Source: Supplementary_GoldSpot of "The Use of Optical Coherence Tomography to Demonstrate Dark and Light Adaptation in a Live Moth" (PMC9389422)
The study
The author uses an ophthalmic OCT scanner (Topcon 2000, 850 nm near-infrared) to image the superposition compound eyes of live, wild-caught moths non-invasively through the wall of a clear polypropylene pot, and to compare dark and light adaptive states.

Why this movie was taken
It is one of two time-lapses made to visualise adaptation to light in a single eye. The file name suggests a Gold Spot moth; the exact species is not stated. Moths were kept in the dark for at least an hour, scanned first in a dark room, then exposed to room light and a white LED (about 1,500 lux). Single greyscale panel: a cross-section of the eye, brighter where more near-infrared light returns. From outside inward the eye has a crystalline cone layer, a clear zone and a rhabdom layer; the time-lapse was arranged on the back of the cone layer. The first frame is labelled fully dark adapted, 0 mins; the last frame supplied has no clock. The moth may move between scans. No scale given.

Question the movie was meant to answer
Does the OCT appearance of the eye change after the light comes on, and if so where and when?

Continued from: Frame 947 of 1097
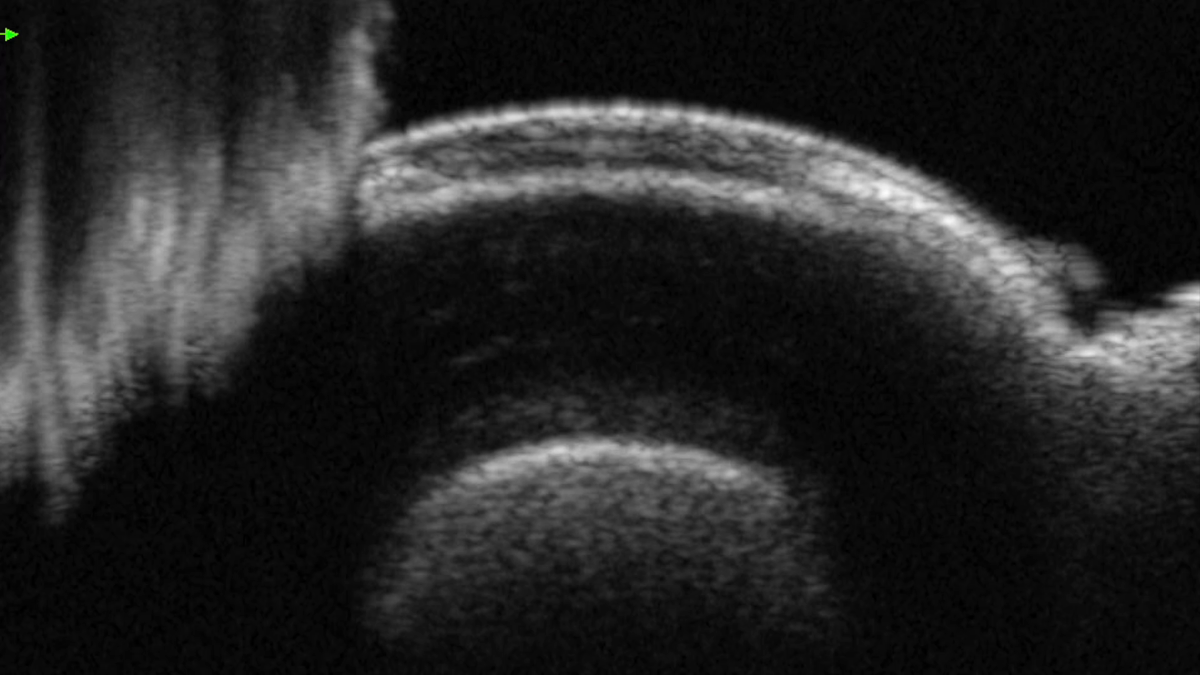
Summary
A superposition eye pools light from many crystalline cones onto each rhabdom across a clear zone. In moths generally, pigment cells tune this by holding screening granules between the cones in darkness and spreading them inward in light.

This eye began dark adapted, with a distinct cone edge, a nearly empty clear zone and a strong rhabdom return. That layout persisted in the scans at 3, 4, 5 and 6.5 minutes, presumably counted from light onset. By 18 minutes a broad scattering band lay behind the cones and the rhabdom arc had lost nearly half its brightness. The band deepened further at 21 and 25 minutes, when scatter fell to half its peak about 1.7 times as deep below the cornea as in the dark, while the arc dropped below a tenth of its first brightness. The arc was undetectable in the scan marking the start of dark adaptation. Recovery was partial by 41 minutes, with about half the scatter just behind the cones remaining, and nearly complete across the centre by 90. Pigment dispersing and then withdrawing probably explains this cycle, although no granules were resolved. The gradual transitions are fades between scans, not tissue speeds.

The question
Yes: the OCT appearance changed, mainly just behind the cones, where a scattering band formed, and at the rhabdom layer, which returned less light. Frame 439 (mixing the 4- and 5-minute scans) still looks like the dark-adapted eye in frame 245; frame 553, mostly the 18-minute scan, has the band beneath a crisp cornea. The change therefore became visible between 6.5 and 18 minutes. Frame 807, a blend into the 41-minute scan, and frame 947 (90 minutes) show reversal, which strengthens the link to adaptation. The paper's companion movie of a large yellow underwing shows the same cycle: little or no band through 13 minutes, a band by 16–17, no rhabdom arc at 39, a band still present after 24 minutes of recovery and an open eye at 50. The movie answers whether and where clearly for this eye, but when only partly, because sampling is sparse. Pigment as the cause remains inferred, and section and posture varied.

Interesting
First, the eye showed no clear response through 6.5 minutes, and the yellow underwing little or none through 13. Small tortricid moths begin closing their superposition pupils within 2–4 seconds of strong ultraviolet light (PMC13086707). Pigment transport may start late here, or early movement among the cones may be invisible to OCT. I am fairly sure of the visible delay, but not its cause. Scans every 30 seconds in a restrained moth, paired with eyeglow measurements, could separate these.

Second, from 18 to 25 minutes the band deepened by about a fifth while the rhabdom return fell about sevenfold. Pigment spreading inward could account for both, with denser granules adding to the loss. I trust the band more than the arc: in the yellow underwing, two scans both labelled 20 minutes share a similar band but differ several-fold in arc brightness, so section or beam angle matters. Registered volume scans and histology of eyes fixed at matching times would test this.

Third, the haze above the rhabdom boundary weakened in light and returned in recovery, but the clear-zone flecks were already missing at 6.5 minutes, before any band formed. The flecks therefore probably depend on section rather than pigment; they might be tracheae or retinula cell bodies, which lie within the clear zone in a noctuid moth (PMC13086690). Confidence in their identity is low. Three-dimensional OCT matched to micro-CT or electron microscopy could identify them.

